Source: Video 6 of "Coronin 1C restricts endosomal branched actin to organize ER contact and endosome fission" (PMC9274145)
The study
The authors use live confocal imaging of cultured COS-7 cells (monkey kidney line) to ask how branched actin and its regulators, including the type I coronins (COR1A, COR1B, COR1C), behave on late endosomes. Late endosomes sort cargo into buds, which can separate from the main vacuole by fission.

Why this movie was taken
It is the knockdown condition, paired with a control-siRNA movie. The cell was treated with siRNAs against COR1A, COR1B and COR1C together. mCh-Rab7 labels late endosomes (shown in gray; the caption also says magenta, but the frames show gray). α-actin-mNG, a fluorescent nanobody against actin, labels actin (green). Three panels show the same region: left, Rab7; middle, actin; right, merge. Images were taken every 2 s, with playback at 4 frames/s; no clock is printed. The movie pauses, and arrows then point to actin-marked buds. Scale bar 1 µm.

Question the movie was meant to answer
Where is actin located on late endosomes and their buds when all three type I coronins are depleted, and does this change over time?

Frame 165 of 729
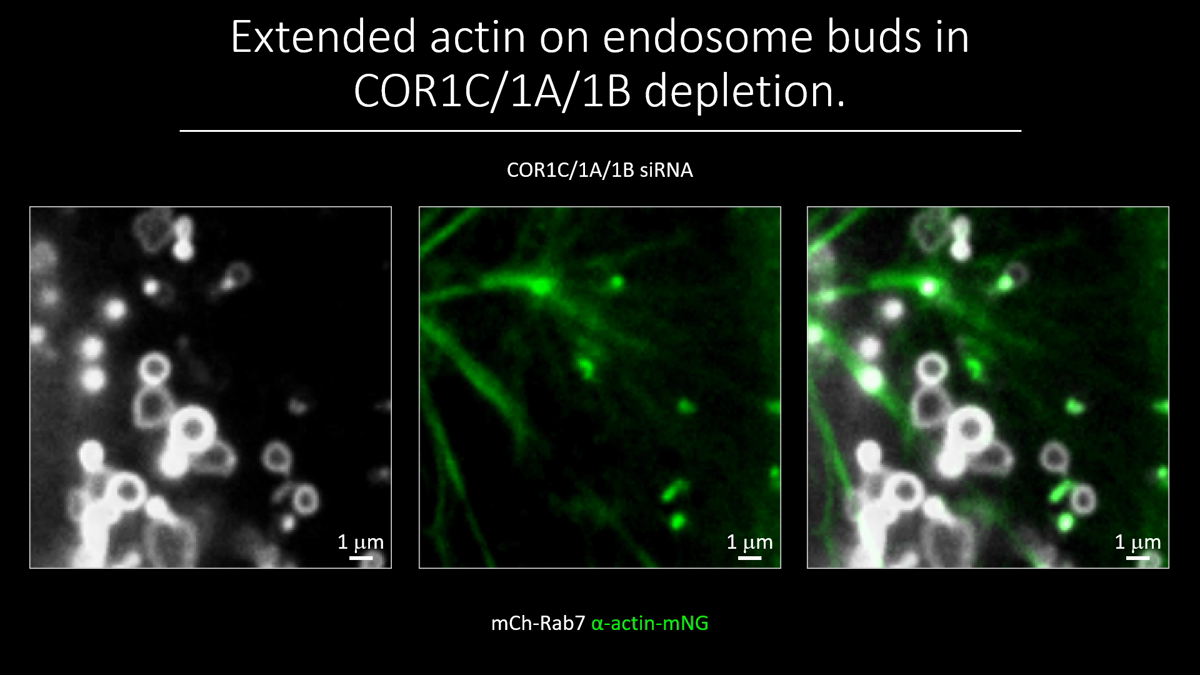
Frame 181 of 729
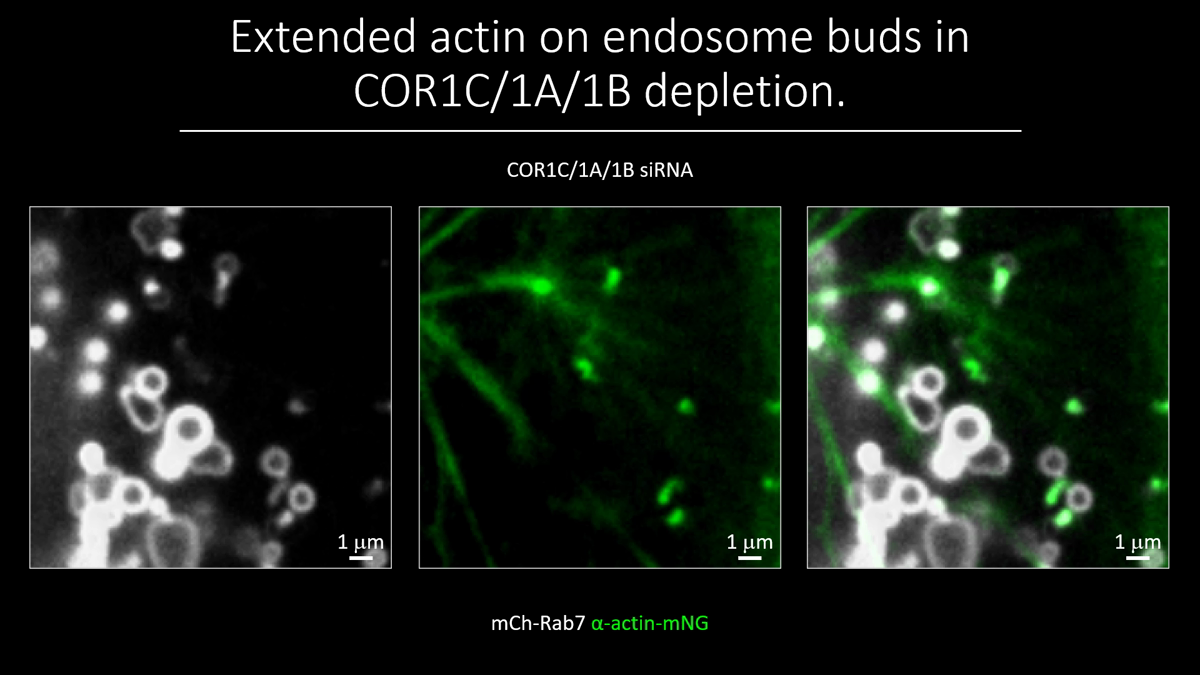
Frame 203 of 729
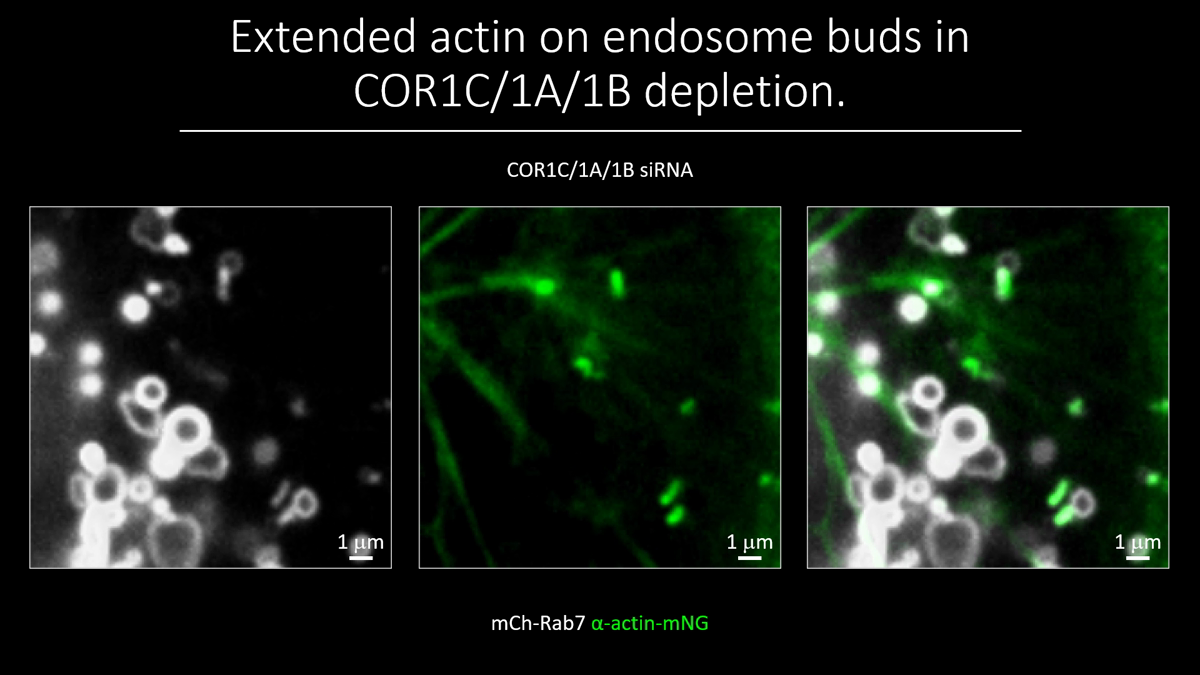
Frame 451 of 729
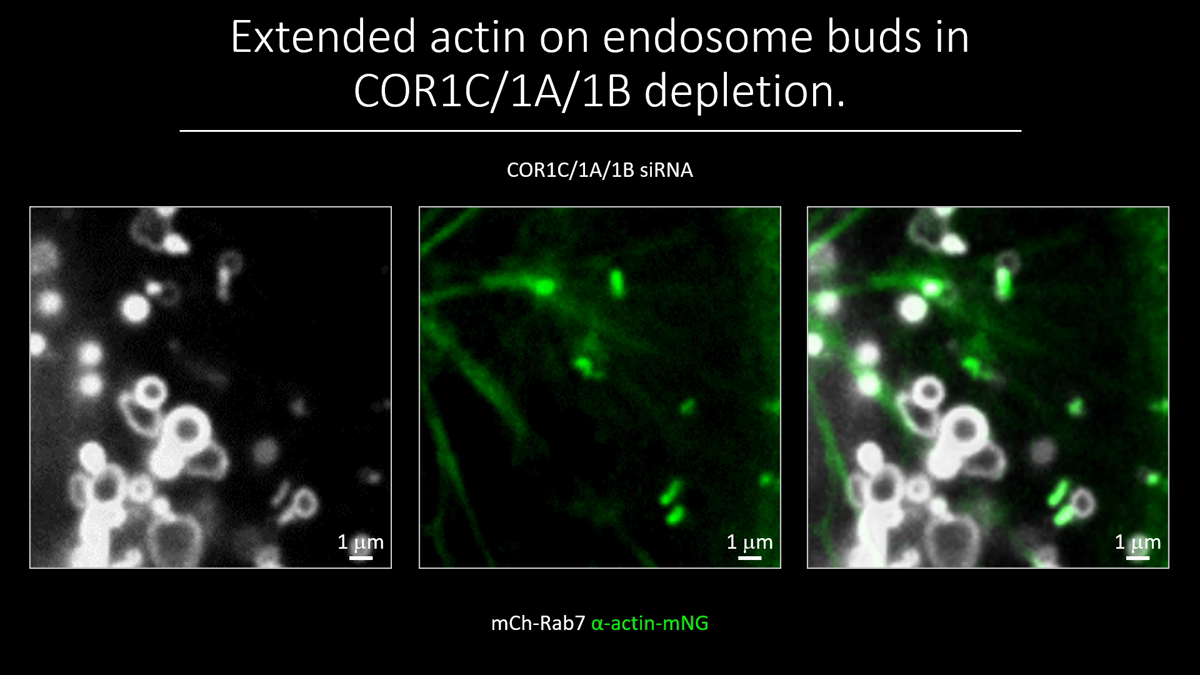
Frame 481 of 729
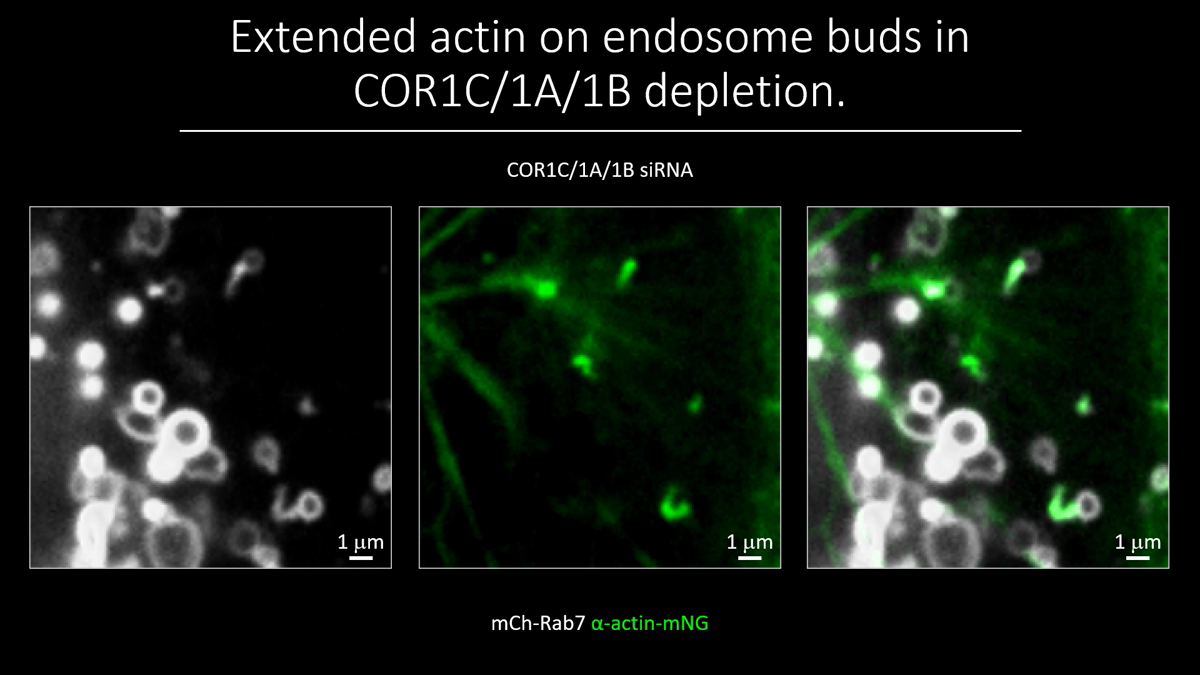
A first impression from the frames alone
Two coated rods lie side by side, join end to end into a hook and V, then collapse into one long coat. Seen: the rods stay parallel and separate for many images. Their ends away from the vacuole then meet (frame 481), form a V (494) and resolve into one upright rod and then an L (503-541). The notes record summed actin staying within about a tenth of that on the separate rods, with some saturation. Inference: long-lived branched coats may stick to or cross-link each other, so part of the extended actin after coronin loss could come from coats coalescing and not from growth along one bud. Alternatives are a single folded bud whose connecting bend was out of section, or simple contact without membrane fusion.

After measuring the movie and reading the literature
Two actin-coated endosome rods join end to end
In one coronin-depleted cell, two separate actin-coated membrane rods met at their tips once and then appeared as one linked structure for about a minute, but what links them and whether coronin loss matters are untested.

Late endosomes shed recycling carriers from buds whose necks carry branched actin. The source paper shows that losing all three type I coronins lets actin spread along the bud and reduces fission. The first reader saw two coated rods join in the knockdown movie and suggested that coalescing coats could explain part of the extended actin.

What cannot be tested comes first. There is one event, in one cell. The movie is a single plane with no membrane, cargo or bleaching test. The control actin movie offers no comparison: two coats are present in only 2 of 61 images and never closer than about 0.6 um.

The joining itself is seen. Actin forms two objects in 17 of 17 images from 97 to 465, moving without correlation, and one object in 29 of 29 images from 473 to 685, passing through a hook, a V and an L. Summed actin over the join is 101, 98, 97, 91, 90, so two existing coats combined. The parallel stage lasted 8 images, about 14 s; the rest is the authors' pause.

The movie opposes the suggestion about extended actin. Both rods lengthened before they met, and total actin doubled from 121 to 465. The joined coat did not stay long: it became a bright dot with a dim stalk, while other actin also faded.

The lower rod's relation to the bright round endosome is uncertain. Rab7 between them is 0.04 of the ring peak at 135, 0.86-1.0 at 195-465 and 0.22 at 487. The ring touched these objects three times and parted each time. Contact can therefore look like continuity in this plane, although intermediate values of 0.20-0.37 leave room for a thin neck and for a bud handed over at fission.

Two separate coated objects meeting and staying linked is the best reading, about 65%. Against it, the gap was near the resolution limit for about 10 s beforehand, a stricter threshold splits the object at 685, and the end shape could be two objects side by side. A folded bud and a handed-over bud each keep about 15%. Sticking, membrane fusion and confinement are not distinguished.

The paper's text and Figs 1-5, S1 and S4 do not report joining. Actin spots fusing on late endosomes are known (PMC11498936). What remains new is one end-to-end joining of two rods: a new case of a known kind, without an established cause.

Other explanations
1. One folded bud with its bend out of section until 473: about 15%. For: single plane, both limbs Rab7 and actin positive, small final gap, no Rab7 gap at 481. Against: uncorrelated steps, edge gap up to 1.3 um, about 1.8-fold Rab7 difference (104 vs 58 at 135, 126 vs 71 at 203), flat sharpness.
2. A bud of the bright endosome separates and passes, coat included, to the neighbour: about 15%. For: Rab7 bridge 0.86-1.0, the authors arrow it as a bud, the bridge is lost by 487 just after the tips meet, and a thin earlier neck is not excluded. Against: 0.04 at 135, and the same ring gives a 0.64 bridge with the joined object at 609-617 and parts again. The paper found actin leaving with the bud in 5% of fission events (Fig 1I, n=19), in cells without knockdown.
3. Chance overlap or tracking error: about 5%. Against: both channels, 29 of 29 images.
4. New actin growth producing the join: not supported, the sum did not rise at 465-495; growth or focus entry before the join is seen.
5. Pause or saturation artefact: rejected; the pause only inflates duration.

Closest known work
Nearest opened: PMC11498936 (by keyword): late endosomes of mouse visceral endoderm; the Fig 6A legend marks 'the fusion of actin spots' on a late endosome, and Arp2/3 inhibition reduces and slows homotypic fusion. Same: actin patches joining on late endosomes. Differs: one large endosome, no coronin loss. Left as new: end-to-end joining of two coated rods that were separate, seen once.
PMC3380866 (by keyword): WASH domains on one endosome coalesce when actin or Arp2/3 is lost. Same: domain coalescence. Differs: opposite actin condition.
PMC8654373 (by keyword): CapZ loss raises F-actin around early endosomes, entangles them and impedes fusion. Same: excess actin alters vesicle interaction. Differs: early endosomes, no joining; it would predict less fusion.
PMC5927470 (by keyword): actin patches are preferred fusion sites on the Coxiella vacuole. Differs: pathogen vacuole.
PMC8186482 (abstract only): kiss-and-run and tethering of late endocytic organelles.
PMC9274145: source paper, read as above; extended coats but no joining.

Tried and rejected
Focus jump (sharpness flat). Pause and saturation artefacts. Rab7 level as a mixing tag: gradient with Rab7/actin near 0.6, inconclusive. Actin disassembly after joining: not claimed, other regions fade too. Merge counting as a rate: a check gave one lasting join of two bud-sized objects, the rest mostly flicker at a stress-fibre node or within objects. Close-pair list: 31 pair-images under 0.6 um, some on stress fibres or in the central cluster, whose fates were not traced, so no joining fraction is given. First V5 count (46 of 61 images with two or more objects) was rejected because a constant value of 162 pointed to the panel border; replaced by a check.

